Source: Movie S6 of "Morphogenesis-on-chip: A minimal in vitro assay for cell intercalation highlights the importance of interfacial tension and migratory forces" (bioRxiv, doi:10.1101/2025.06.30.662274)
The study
The authors confine four cells (a quadruplet) on a fibronectin micropattern, as a minimal unit for studying neighbour exchange (intercalation, or T1 transition), and follow the contact between two opposite cells, the central junction.

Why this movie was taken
It accompanies the basic description of MDCK epithelial quadruplets on cross-shaped patterns, with no stated perturbation. The cells stably express far-red LifeAct (filamentous actin), but the movie shows segmentation masks, not fluorescence. Left: each cell is a flat grey or white shape on black; the grey level is only a label, and the red line appears to mark the tracked edge. Right: "Edge 1" length (µm) against time (min), with the whole curve drawn from the start; a red dot marks the current time and dashed red lines mark intercalations called by the software. Length is signed: negative is the initial junction state, and each intercalation changes the sign. 60 frames, 10 min apart, 0 to 590 min. No scale bar.

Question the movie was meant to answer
How do cell shapes, neighbour contacts and central junction length behave over time in a confined quadruplet?

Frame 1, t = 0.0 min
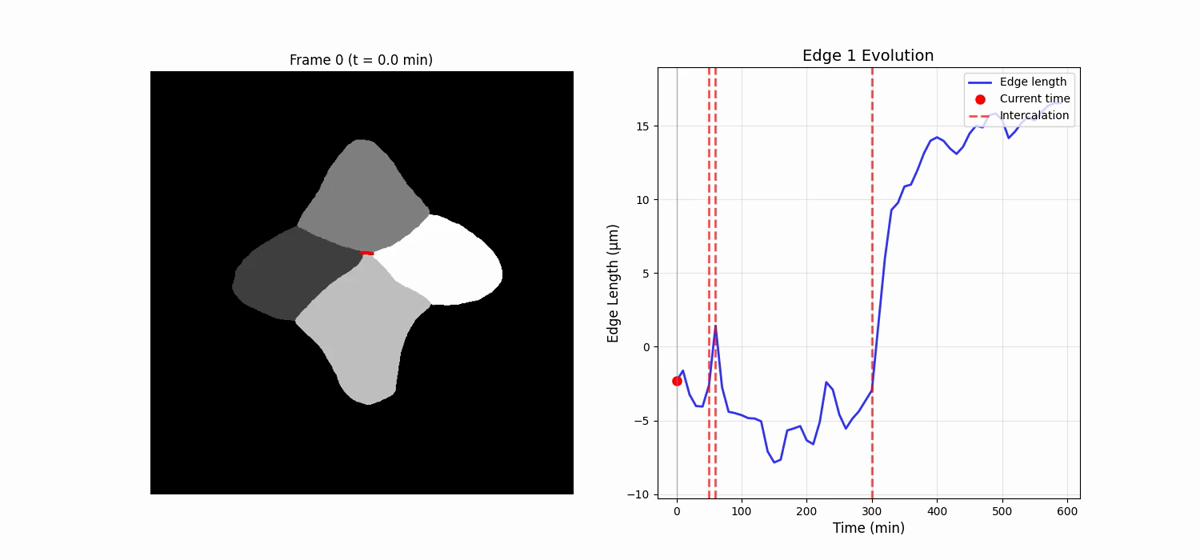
Four MDCK epithelial cells share one fibronectin cross, each occupying roughly one arm, which makes them about the smallest group that can exchange neighbours. In epithelia generally, E-cadherin holds such cells together and couples their cortices. Actomyosin tension tends to shorten a contact, while adhesion and the pull of cells spreading on matrix can lengthen one. In a T1 transition, the contact between two opposite cells shrinks to a four-way vertex and a new contact grows between the other two. The assay asks how the central junction behaves when the pattern fixes the cell number and outer geometry but leaves the contacts free to remodel.

At the start the quadruplet sits very close to that four-way vertex. The upper and lower cells touch through a junction of only about 2 µm (plotted as −2.3, the initial state), which just separates the left and right cells, while the four outer contacts are far longer. Little remodelling would therefore be needed to swap neighbours, although closeness to the vertex does not show that a swap is under way. The lower cell's inward-curved free edge probably reflects cortical tension across a non-adhesive gap between arms; the masks cannot show actin, myosin or force.

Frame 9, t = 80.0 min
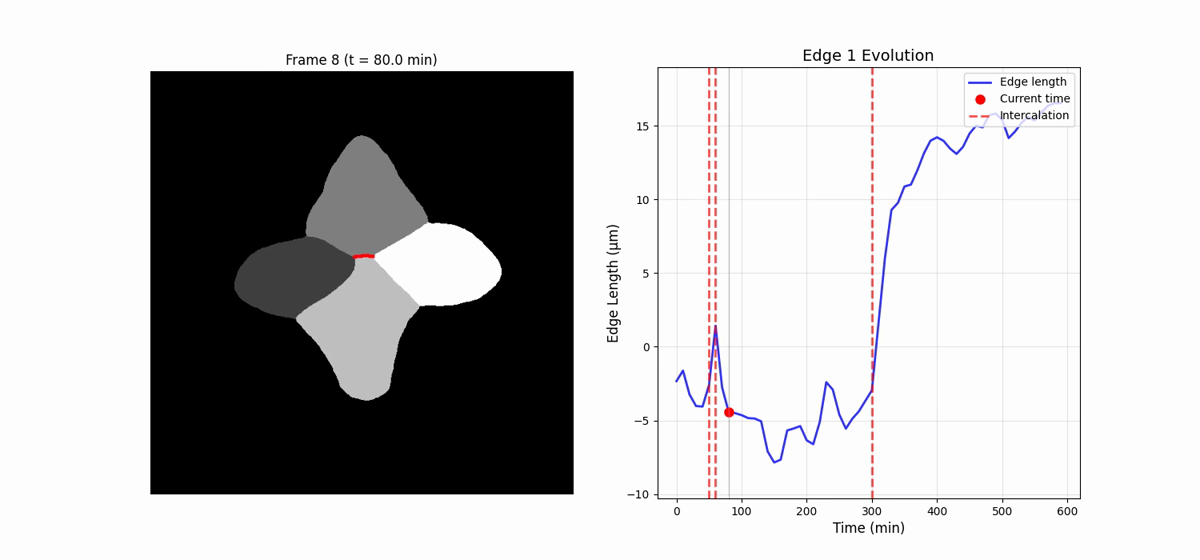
The quadruplet fluctuates around the four-way vertex without committing to a neighbour swap. The central junction dips to about 1.6 µm at 10 min, lengthens to 4 µm by 30-40 min, then shrinks. The trace crosses to about +1.4 µm at 60 min, which would mean that left and right cells briefly touch, but by 70 min the upper and lower cells are in contact again, and by 80 min their junction is about 4.4 µm. The two software-called intercalations thus amount to one reversed excursion, resting on a single time point. The companion LifeAct movie, apparently of this quadruplet, resolves no left-right contact then, so a small segmentation error near the vertex is a serious alternative.

If real, the reversal suggests that collapsing a junction is not enough: the new contact must also grow and stabilise. Reversible exchanges driven by junction-length fluctuations are known in the fly notum (PMC5703647). Probably small imbalances among cortical tension, adhesion and traction move this short junction back and forth. The cells keep their arms while their contacts remodel: the upper-left contact shortens and the lower-right one straightens.

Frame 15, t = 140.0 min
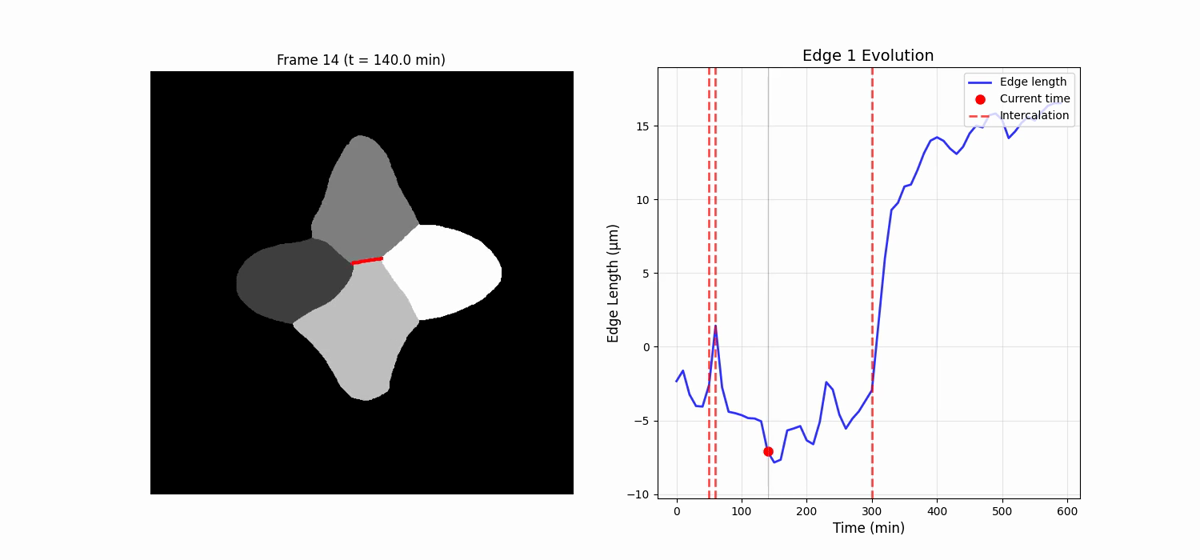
The quadruplet moves away from the four-way vertex and settles deeper into its original arrangement, with the upper and lower cells as neighbours. Their junction creeps from about 4.4 to 5 µm between 80 and 130 min, then reaches about 7 µm in a single 10 min step. The growth is one-sided: the vertex at the left cell barely moves along the junction, while the right cell's inner tip blunts and withdraws from the centre.

The right cell also broadens toward the lower arm, lengthening its contact with the lower cell as its contact with the upper cell shortens and the upper cell's base narrows. The central junction is therefore probably responding to forces across the whole group, such as contraction or shifted traction in the right cell, rather than only to tension along itself. Relaxation of the junction's own cortex would also lengthen it, and masks cannot separate these. The slow phase followed by a jump hints at stepwise vertex movement, although the jump rests on one interval.

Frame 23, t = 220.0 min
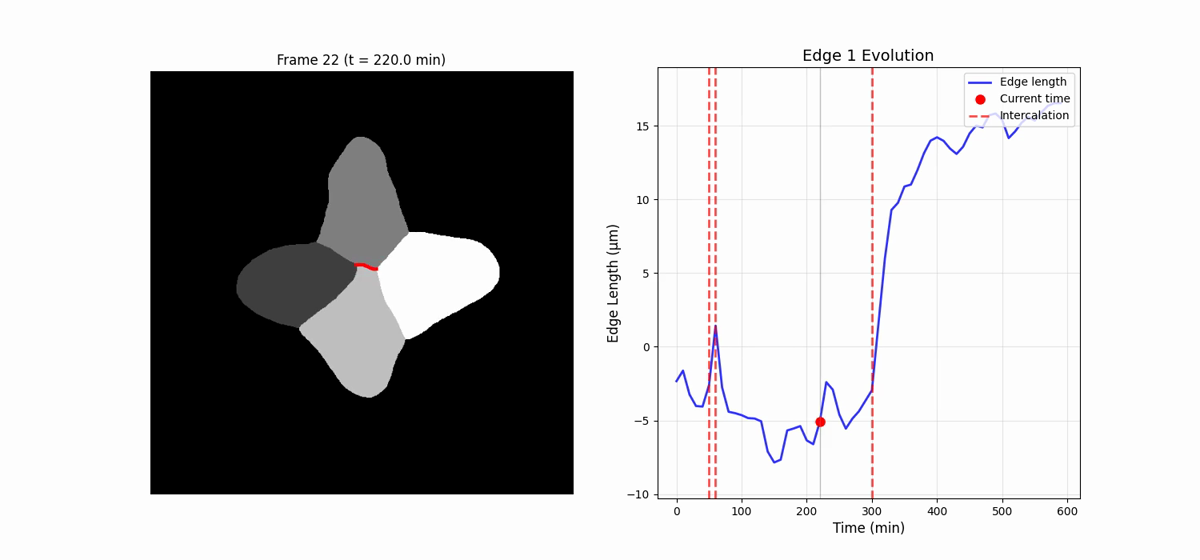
The quadruplet stays in its original arrangement, but its central junction alternately lengthens and shortens instead of stabilising. The junction between upper and lower cells peaks near 7.8 µm at 150 min, falls to about 5.5 µm by 170-190 min, regrows to 6.6 µm at 210 min, then drops to about 5 µm. Both vertices converge, by about 1 µm each, during the first shortening, whereas the later regrowth and drop come almost entirely from the right cell's side. The earlier one-sided withdrawal was therefore partly reversible.

Meanwhile, the upper and lower cells narrow across the centre, and the right cell shifts toward the lower arm as the upper cell's flank becomes concave. The lower cell's footprint shrinks by about a fifth while the right cell's grows by about a tenth. This slower reshaping probably reflects a redistribution of cortical tension and substrate traction, on which faster junction fluctuations are superimposed. Pulsed actomyosin contraction, known in other epithelia, could drive those fluctuations, but 10 min sampling and masks cannot test it. A slight tilt and bend at 220 min suggests an uneven pull on the junction, though segmentation could contribute.

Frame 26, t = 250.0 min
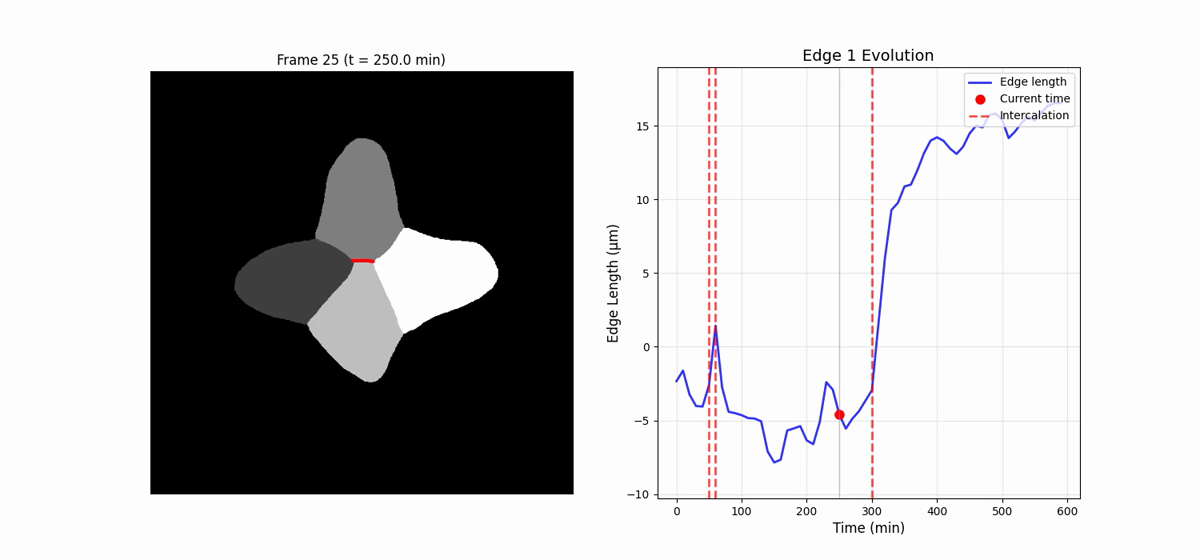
The quadruplet approaches the four-way vertex again but recoils without exchanging neighbours. In the masks, the right cell's inner tip advances between the upper and lower cells, halving their junction from about 5 to 2.4 µm in 10 min. The tip then backs off more slowly, and the junction regrows to about 4.6 µm by 250 min. The left vertex contributes a smaller outward drift, so most of the excursion again comes from the right cell's side. LifeAct in the companion movie, apparently of this quadruplet, is too faint at that tip to confirm how far it advanced.

The lower cell changes more steadily: its tip withdraws along its arm, its corner with the left cell moves inward, and its footprint falls by about an eighth, while the junction shifts slightly toward the upper arm. This probably reflects contraction or weakened spreading with a gain in height: in the companion movie LifeAct has become denser in both the upper and lower cells as they shrink, but not in the left cell. Meanwhile, the upper cell's base bulges into the right cell, suggesting a pressure or tension imbalance across that contact. The group is therefore reshaping even though the junction ends near its starting length.

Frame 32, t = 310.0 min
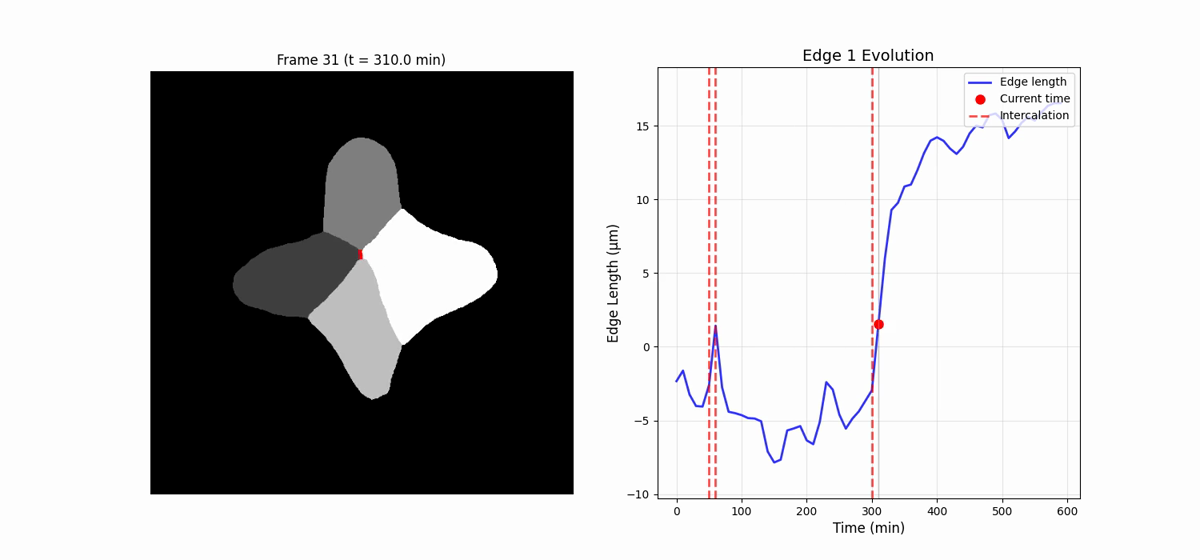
The quadruplet now exchanges neighbours: the upper and lower cells separate, and the left and right cells meet across the centre. After lengthening to about 5.6 µm at 260 min, the old junction shrinks steadily to 3 µm by 300 min, mainly because the right cell's vertex advances while the left one stays nearly still. Both sides then converge, and by 310 min a perpendicular contact of about 1.5 µm has formed in the masks. The swap itself is faster than the 10 min sampling. LifeAct in the companion movie, apparently of this quadruplet, still seems to show a short upper-lower contact at 310 min, so the exact crossing is uncertain by about one frame.

The right cell's base broadens along both adjacent arms and its footprint grows by about a quarter, while the upper cell's base narrows, its footprint shrinks by about a seventh, and its bulge into the right cell flattens. From 290 min the lower cell re-extends along its arm, reversing its earlier withdrawal, as its inner end tapers. Outward traction by the lower cell, contraction of the upper cell and right-cell spreading probably helped open the contact, though junctional contraction could act too. At about 1.5 µm this contact is hardly longer than the possible one at 60 min, so its length alone cannot show whether it will last.

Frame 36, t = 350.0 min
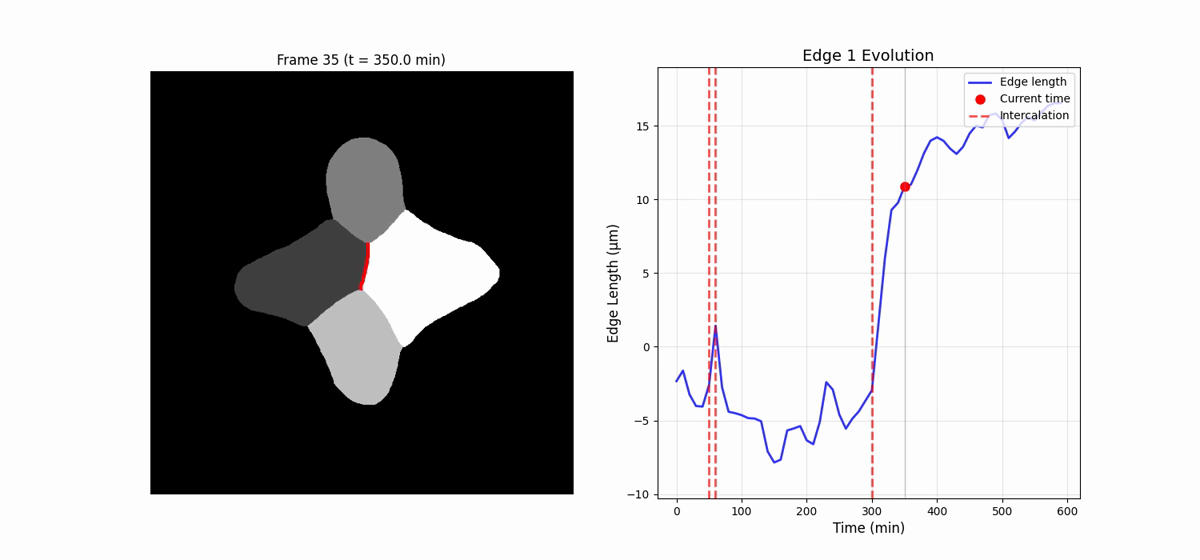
The quadruplet consolidates its neighbour exchange by rapidly growing the contact between left and right cells, from 1.5 to 9.3 µm in 20 min. Growth then slows, reaching about 10.9 µm by 350 min. Unlike the excursion at 60 min, this contact is not reversed, and it already exceeds the old junction's 7.8 µm maximum.

Most of the growth comes from the lower cell, whose inner tip retreats far more than the upper cell's. The lower cell's outer tip advances only slightly, mainly by 320 min, so outward pulling alone cannot explain the retreat. Instead, the cell shortens and broadens at nearly constant footprint and its tapered inner end rounds up. Release of tension after it detached from the upper cell, or contraction within the lower cell itself, could do this. In the fly germband, contracting cells at the two ends help new contacts grow (PMC4775222). Adhesion between left and right cells probably helps hold the contact.

The left cell also broadens, its footprint growing by about a quarter as it extends along the upper cell's flank and, later, toward the lower arm, while the right cell's outer corners barely move. Left-cell spreading may therefore push or pull the contact open too. This fast-then-slow growth is consistent with relaxation toward a new force balance, though masks cannot reveal the forces.

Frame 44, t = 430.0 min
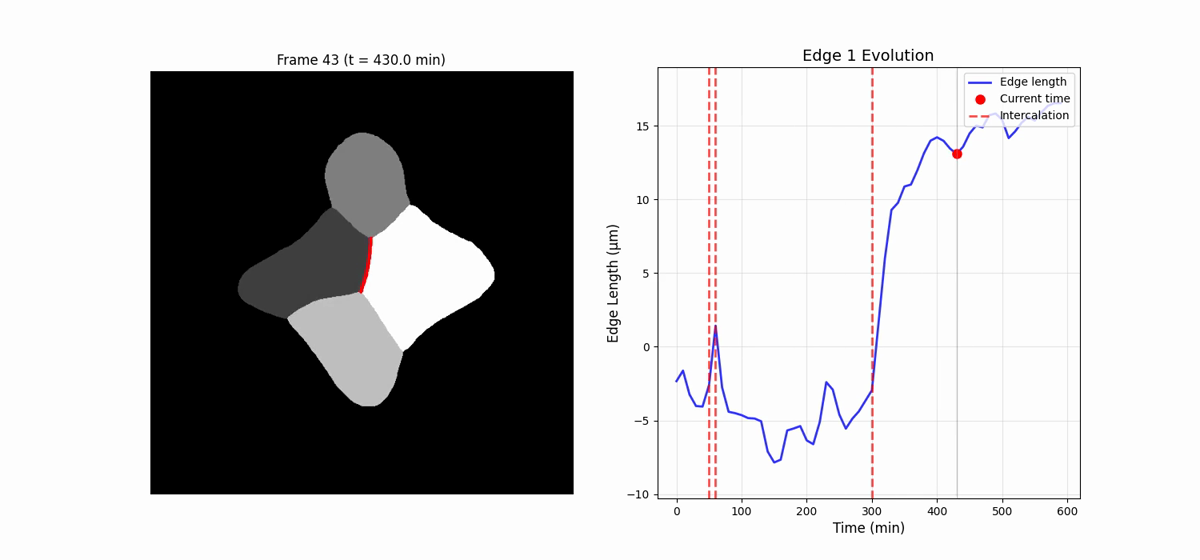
The quadruplet keeps its new arrangement, and the contact between left and right cells is now long enough to fluctuate without approaching the four-way vertex. After a pause it resumes growing at about 360 min, reaches 14.2 µm at 400 min, then shortens to about 13.1 µm by 430 min. Before the exchange, a swing of a few µm could bring the group close to a swap; now a similar one would not.

Both ends of the junction move apart about equally until 400 min, the upper one toward the right cell and the lower one toward the left cell, which tilts the contact. The lower end then swings back to where it began and undoes the tilt as the junction shortens. At the group's edge the lower cell reshapes most. Its outer tip stays put while its corner slides outward along the left cell's flank, lengthening their contact and reversing the left cell's earlier advance toward the lower arm. The lower cell is probably spreading sideways or rebalancing cortical tension against the left cell, into which its inner end now bulges.

Meanwhile, the left cell climbs the upper cell's flank, leaving the upper cell rounder. The companion movie, apparently of this quadruplet, shows that cell standing up as a refractile, LifeAct-dense body, so it has probably contracted and gained height, and its neighbours spread into the space it left.

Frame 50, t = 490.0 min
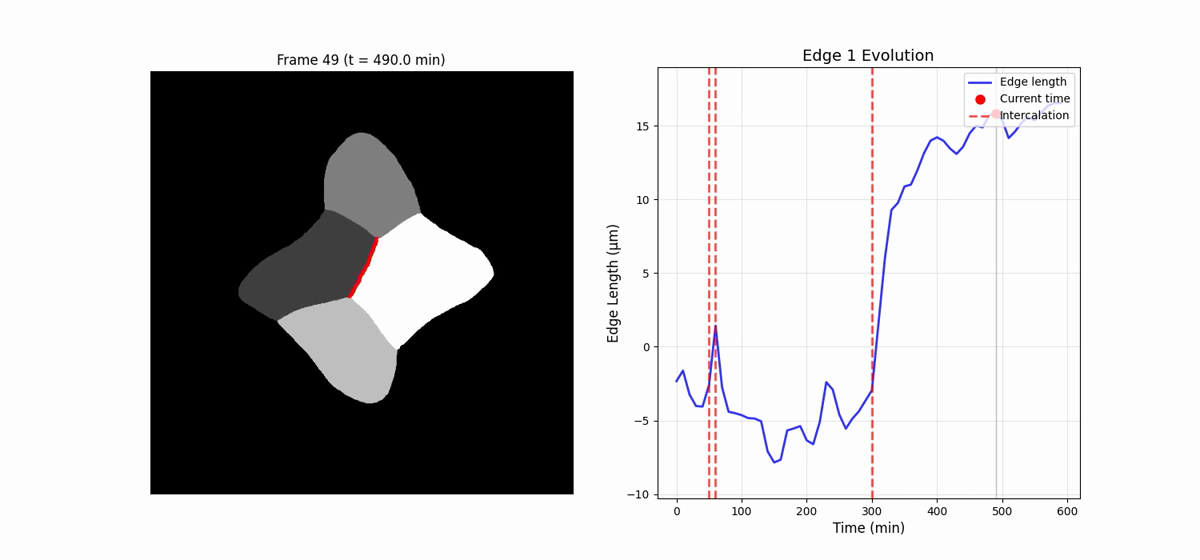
The quadruplet extends its new contact again: the left-right junction grows from 13.1 to about 15.8 µm, about half by skewing and half by its ends separating along the upper-lower axis. The upper vertex moves toward the right cell by about 450 min, and then the lower vertex moves into the left cell and, later, slightly back along the lower arm, together more than doubling the junction's tilt. This growth is much slower than the lower cell's retreat just after the exchange.

The upper cell now spreads at its base, advancing down the flanks of both neighbours while its outer tip stays put, so the rounding noted earlier reverses; in the companion movie, apparently of this quadruplet, the same cell loses its refractile, rounded look and flattens. The lower cell's inner end and left corner shift toward the left cell. The upper cell is probably re-spreading on the fibronectin, and the sideways shift of the two end cells shears the junction between them. The junction's bow toward the right cell deepens until about 470 min and then eases back to its starting degree by 490 min, consistent with a passing pressure or tension difference between left and right cells; masks cannot say which.

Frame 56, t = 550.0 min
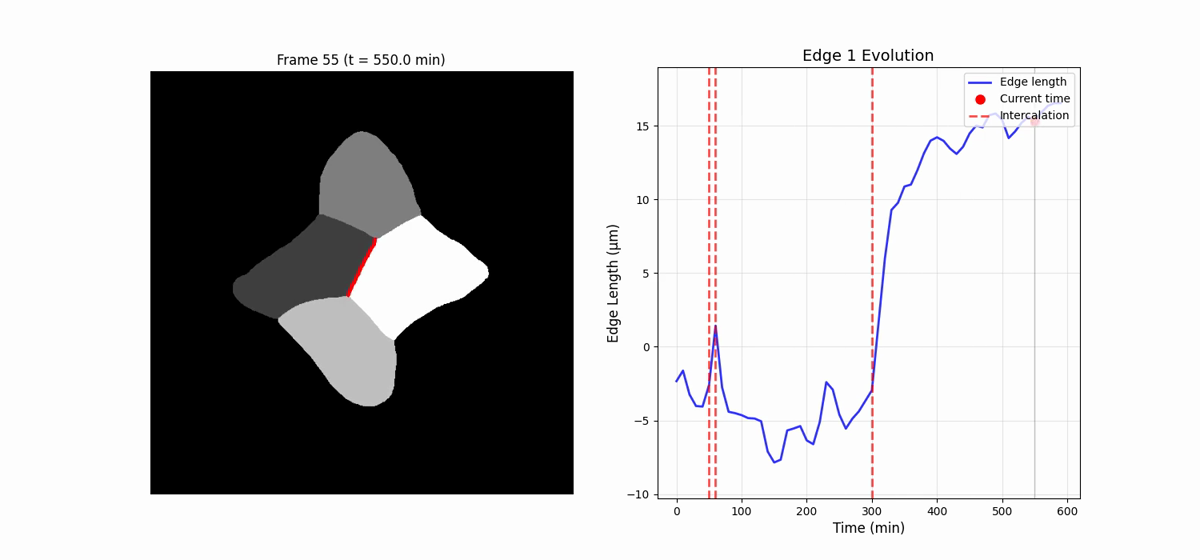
The quadruplet holds its new arrangement, and the left-right junction now fluctuates about a plateau. It dips from about 15.8 to 14.2 µm by 510 min as its two ends draw slightly closer, then recovers to about 15.3 µm. Its upper vertex first slips toward the left cell, then returns, while the junction keeps its tilt. This swing resembles earlier ones in size, but now costs only about a tenth of the contact's length. The group therefore seems to be buffered by its distance from the four-way vertex, rather than by having stopped moving.

Slow reshaping continues at the outer contacts. The upper cell's base creeps outward along the left cell's flank, mostly by 510 min. The right cell steadily withdraws its lower corner from the lower arm, shortening its contact with the lower cell, whose tip extends slightly early on. The lower cell may be pulling along its arm, or the right cell may be contracting. Either way, local contact changes no longer translate into a neighbour change.

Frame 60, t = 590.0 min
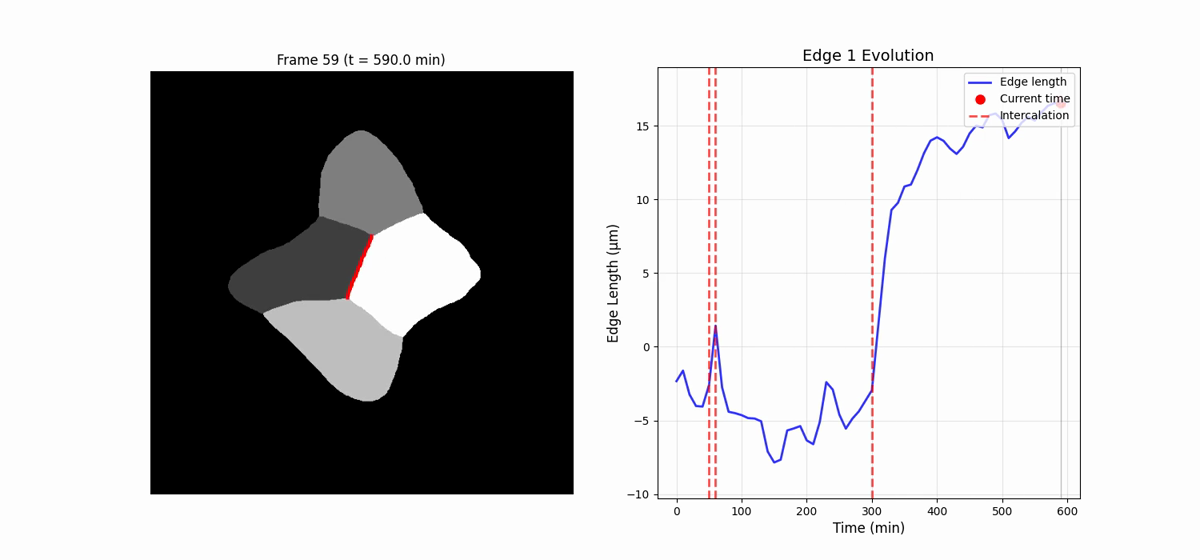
The quadruplet ends the movie in its exchanged arrangement, with the left-right contact at its longest, about 16.5 µm. Most of its growth from 15.4 µm occurs by 570 min. This time its ends separate along the upper-lower axis and its tilt eases slightly, unlike the skewing around 490 min. The last two frames carry the same mask, so nothing after 580 min can be read as the group coming to rest.

The lower cell reshapes most: between 560 and 580 min its two base corners slide outward along both neighbours' flanks while its outer tip withdraws slightly and its bulge into the left cell flattens. Simple pulling along its arm, suggested earlier, now looks less likely; the cell is probably redistributing its spreading sideways. The right cell's tip blunts and pulls back, consistent with local contraction. In the companion LifeAct movie, apparently of this quadruplet, a thin, faint fringe still reaches toward the end of that arm, so the mask probably follows the thicker cell body and the cell may not have let go of the matrix.

Overall, this quadruplet fluctuates for 300 min, returning close to the vertex several times, then makes one lasting exchange. Growth of the new contact to well beyond the size of those fluctuations probably protects it from reversal, though one group cannot establish it.

